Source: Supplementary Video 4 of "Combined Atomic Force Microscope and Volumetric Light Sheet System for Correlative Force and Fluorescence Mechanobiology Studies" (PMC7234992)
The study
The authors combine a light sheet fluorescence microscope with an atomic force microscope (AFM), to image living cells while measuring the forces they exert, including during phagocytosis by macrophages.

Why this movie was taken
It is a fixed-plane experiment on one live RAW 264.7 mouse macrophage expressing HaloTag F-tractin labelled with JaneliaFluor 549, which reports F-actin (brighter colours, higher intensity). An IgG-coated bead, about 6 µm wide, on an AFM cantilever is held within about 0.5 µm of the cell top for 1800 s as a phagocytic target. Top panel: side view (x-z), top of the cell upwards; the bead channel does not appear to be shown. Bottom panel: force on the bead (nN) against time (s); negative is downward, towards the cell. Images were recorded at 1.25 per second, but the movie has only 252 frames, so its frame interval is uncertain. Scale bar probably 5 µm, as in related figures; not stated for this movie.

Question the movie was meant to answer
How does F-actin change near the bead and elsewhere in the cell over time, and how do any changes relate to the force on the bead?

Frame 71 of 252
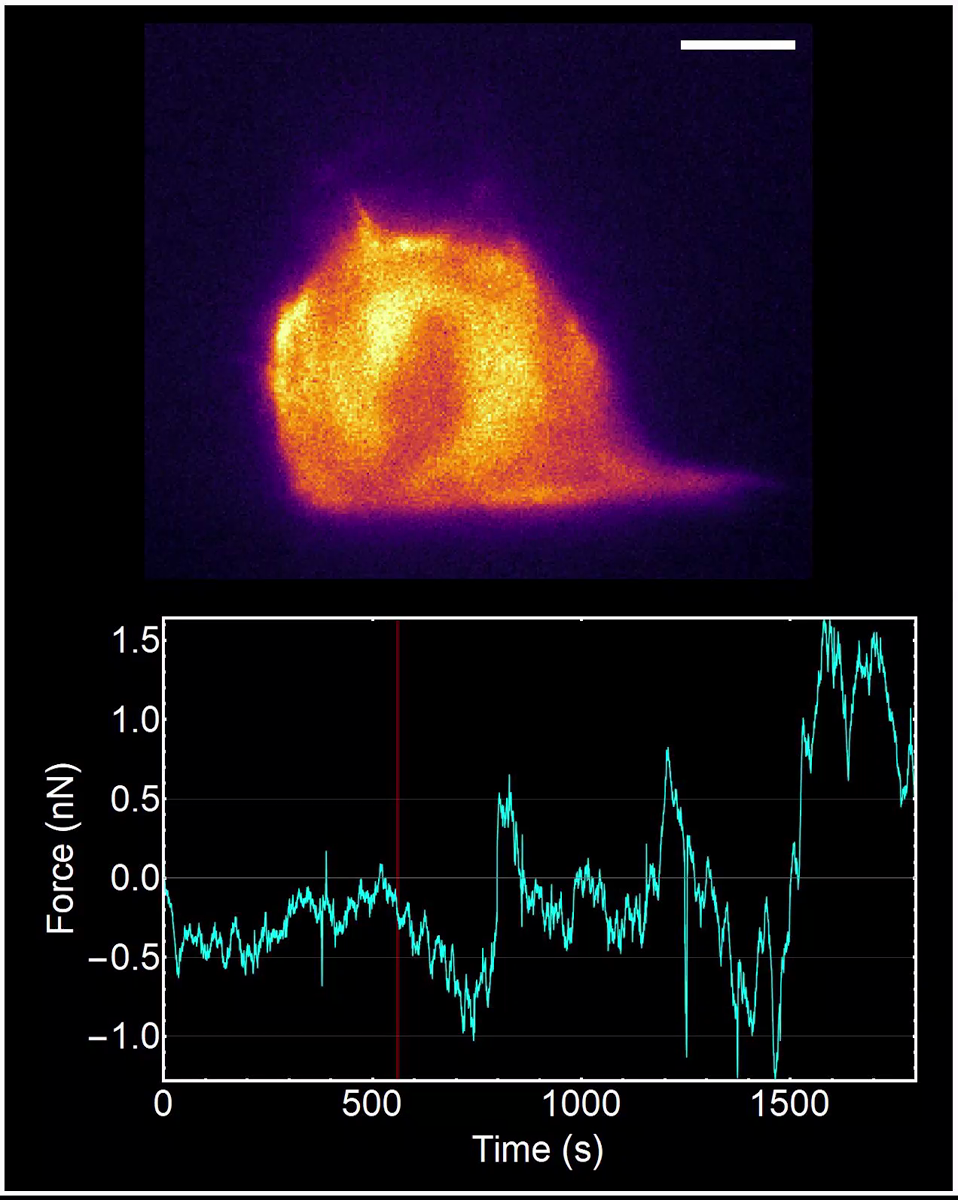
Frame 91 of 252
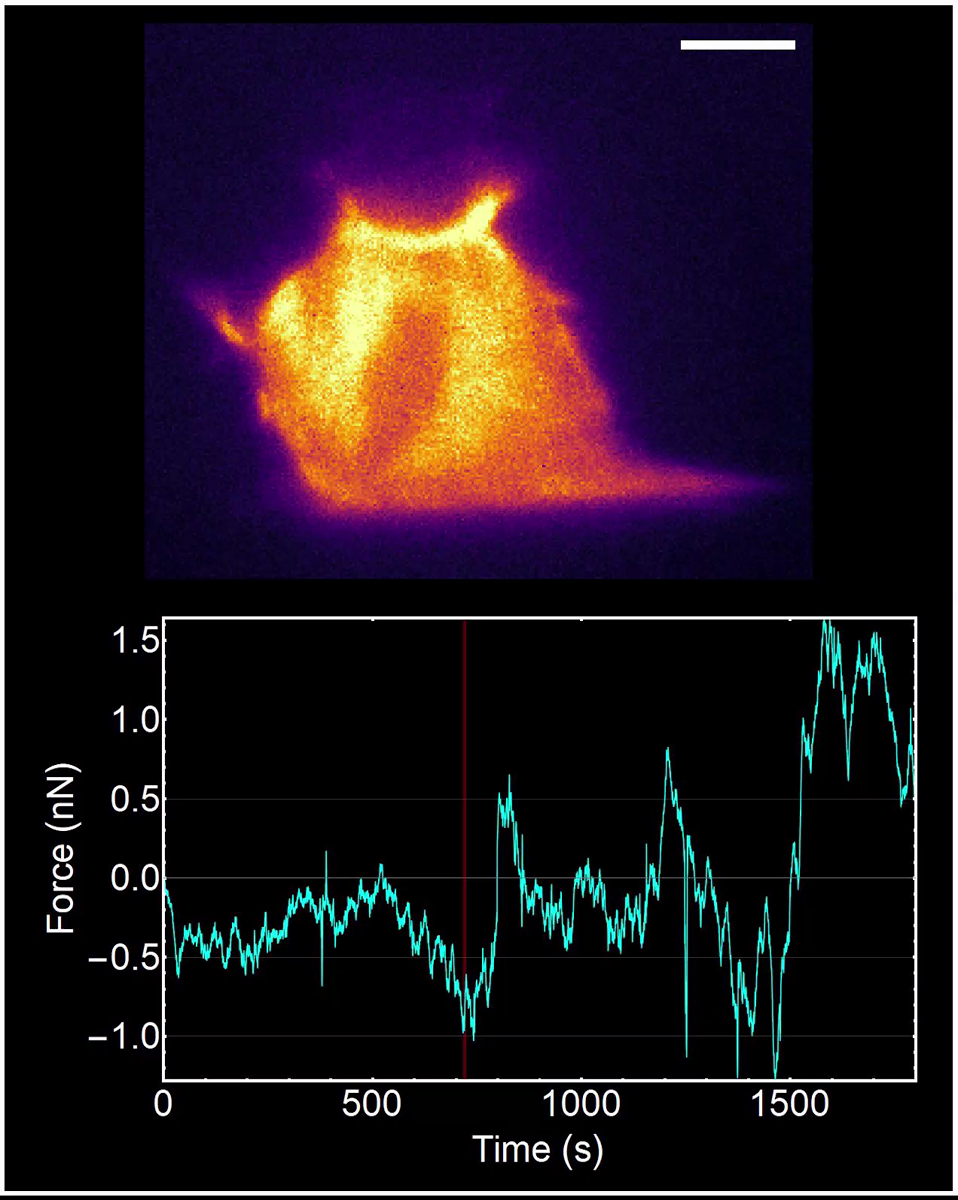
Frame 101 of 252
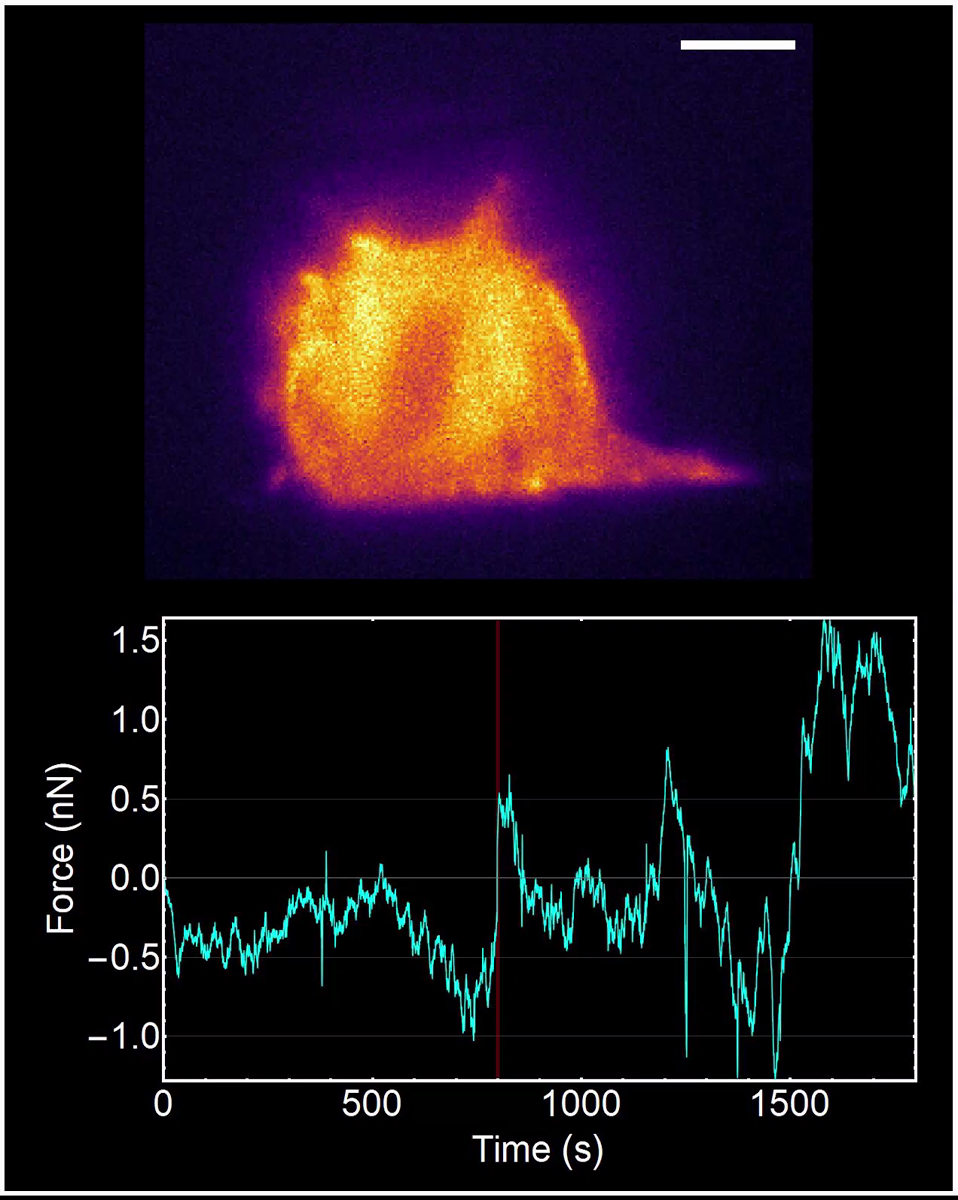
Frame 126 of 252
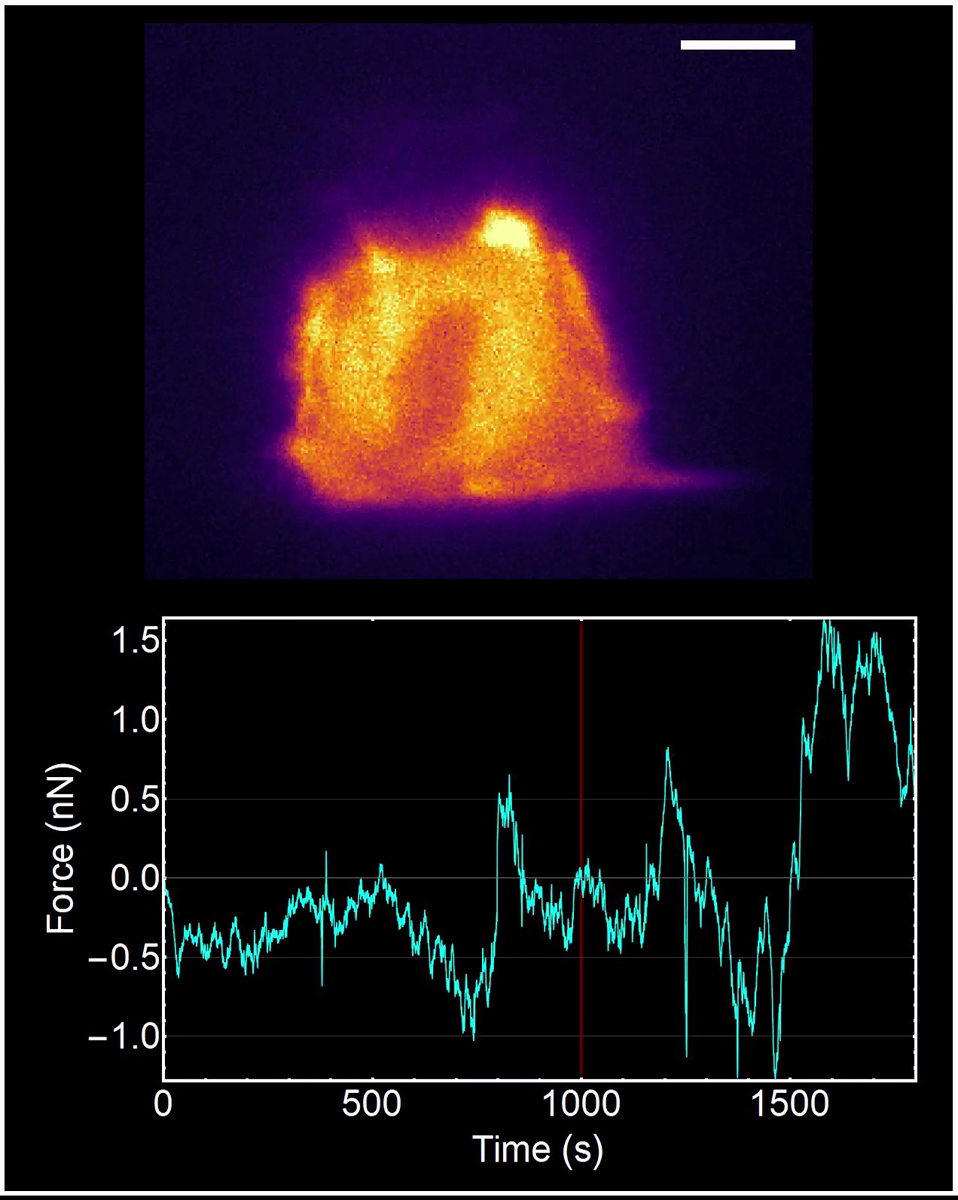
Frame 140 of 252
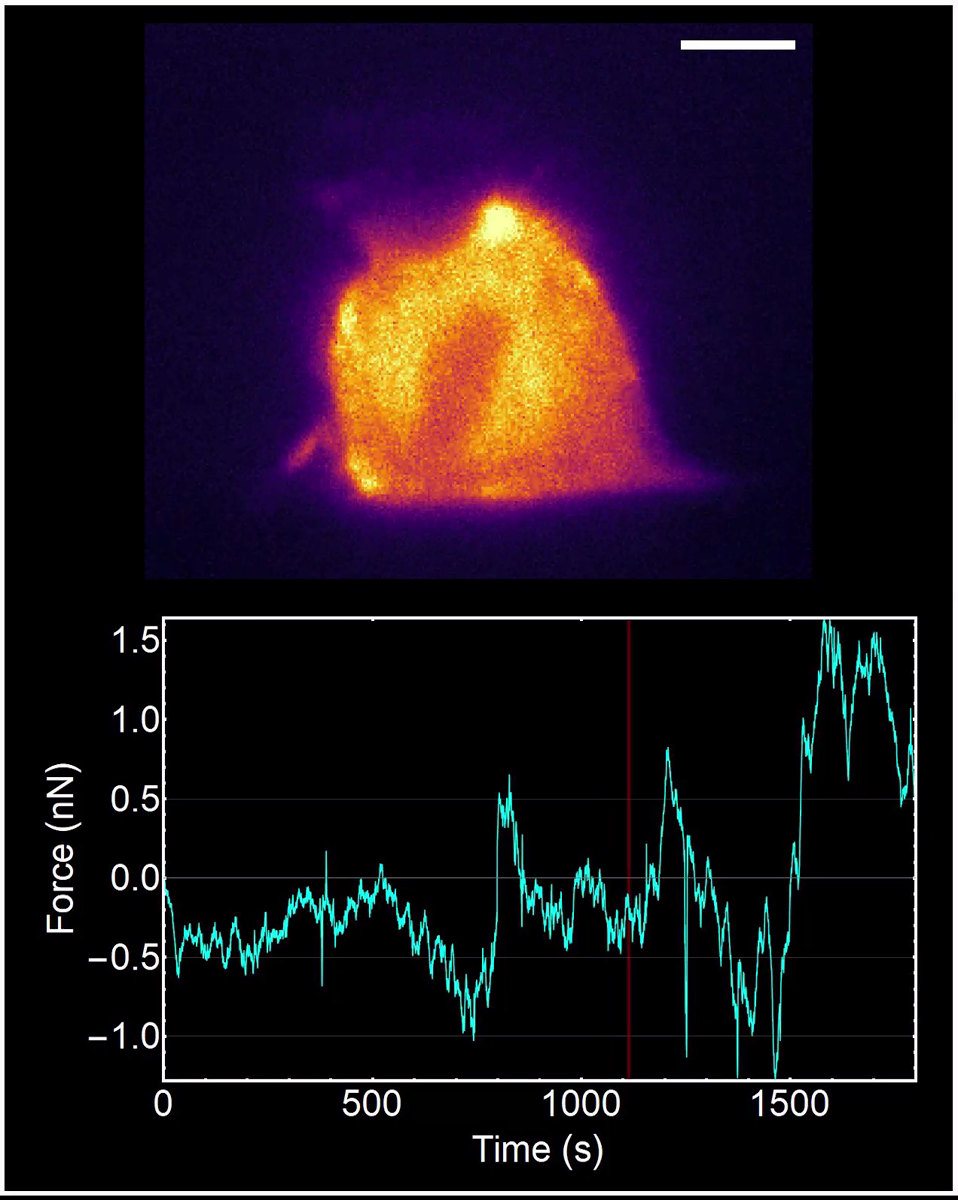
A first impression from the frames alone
The base may rise as the apex sinks when force first turns positive, so the push may be compression rather than active protrusion. Seen: force jumps from about -0.8 to above +0.5 nN near 800 s. Over the same interval the apex and its corners lower slightly, with no apical F-actin burst. The base and basal extension appear a few tenths of a micrometre higher in frame 101 than in frame 94 (if the bar is 5 µm; estimated by eye from contact sheets). Over the whole movie the dip floor also lies lower, and the base somewhat higher, late than early. Inference: a shorter gap between substrate and bead, from stage or cantilever drift or a step, would squeeze the cell and give positive force without protrusion. Real cell flattening or lateral movement on a tilted substrate could look similar. This confound bears on every push in the movie.

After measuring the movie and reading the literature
One macrophage shortens as its push begins
In one macrophage, at one of its three upward pushes on a bead, the cell got shorter from both ends as the force jumped, which looks more like a squeeze or a let-go than the cell reaching up, but the cause was not tested.

The cause of this event is untested: the piezo log, a substrate marker, the bead channel and neighbouring planes are not available. What can be measured is the shape of one macrophage in one plane.

At one of its three upward pushes, near 800 s, the cell becomes shorter from both ends. Its substrate-facing edge rises 0.54 µm in four frames, more than twice any other such rise in the dwell, and its apex falls 0.88 µm. The thin basal extension rises too. Inside, upper material moves down and lower material up. The fitted shortening, about 15%, is the strongest of 105 windows; pulling the bead away reads as an 11% extension, so the method sees a known stretch, although a quiet window reads -5%. Video refresh affects timing at frame 101, but the largest base step is at 102 and refresh frames alone show the change.

Opposite motion of the two ends rules out uniform image drift. Reaching up should make the cell taller, and no apical actin burst is seen. Cantilever bending would be upward and much smaller. A squeeze, from a gap that shortened, is therefore my leading reading, at only about 40%.

Several measurements speak against a simple squeeze. Shortening begins before the force jump, most of the base rise follows it, and force returns to zero while the cell is still short. The cell does not widen, and slice area falls, which also suits a shifted imaging plane. The apex had risen about 1 µm during the earlier pull, so much of its fall may be a cup letting go; the basal extension shortens and curls at the same time. The faint band that falls over the bead may be stray cell light. Base height and force are not significantly linked over the whole dwell (p = 0.08).

The concern does not extend to every push. At 1207 s the sign is weak and inconclusive; at 1530 s the apex rises over 1 µm with bright cup actin. In Video 3, none of six upward force steps has a matching base step, though the bead slowly descends about 0.8 µm.

Fig. 4 contains this force jump but does not plot cell height or gap, and the text treats the piezo as fixed. Side-view cell compression is known from the same group. What is left is a caution about one force event in one cell.

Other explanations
1. Release of a pull plus whole-cell reshaping, about 35%. For: the cup rim rose during the pull (frames 80-91) and falls back by 103; shortening starts as the pull weakens; the basal extension shortens, lifts and curls at frames 101-107. Force zero is uncertain, so +0.5 nN may be partly offset. Against: does not simply explain a coherent base rise across about 13 µm or a transient overshoot.
2. Cell or light-sheet plane shifted, so a different slice is seen, about 23%. For: area falls without widening; z resolution 400-574 nm is close to the base shift. Against: coincidence with the force jump and the smooth interior gradient. Not tested: one plane only.
3. Active protrusion, about 2%: the cell gets shorter, with no apical actin burst. This applies to the 800 s push only; the 1530 s push fits protrusion better.
4. Video compression or whole-image drift alone, below 1%: the largest base step is at a non-refresh frame and the shifts are opposite.

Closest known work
Nearest: PMC5784156 (opened, passages read), same group's side-view AFM; deliberate compression of a SKOV3 cell shortens cytoplasm and nucleus as force rises. Same: vertical shortening with positive force seen from the side. Differs: imposed indentation, no phagocytosis, no unplanned event.
PMC4148660 (opened, passages read): HeLa cells confined by a cantilever at constant height; height variation treated as measurement uncertainty. No bead, cup or step.
PMC8585483 and PMC3029235 (not opened; search openings only): phagocytic force mechanisms.
Left as new: one unplanned shortening at a pull-to-push switch in a published phagocytosis force trace. Six searches found no report of it.

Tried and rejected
The first base fit locked on to the plot frame and was discarded (corrected). The force zero in a check was wrong; recalibrated on grid lines. Left-hand columns were dropped because the cell edge moves across them. Single-frame timing of the band was rejected because frame 101 is a refresh frame. 'Bears on every push' was rejected: 1207 s has base +0.15 µm, apex -0.01 µm and strain -7.6% in one window (about 2 MAD-SD), and in the 1530 s push the apex rises 1.15 µm with bright cup actin. A dwell-long link between base height and force was not significant (p = 0.08). Cell stiffness was not measured, so no squeeze force is claimed.

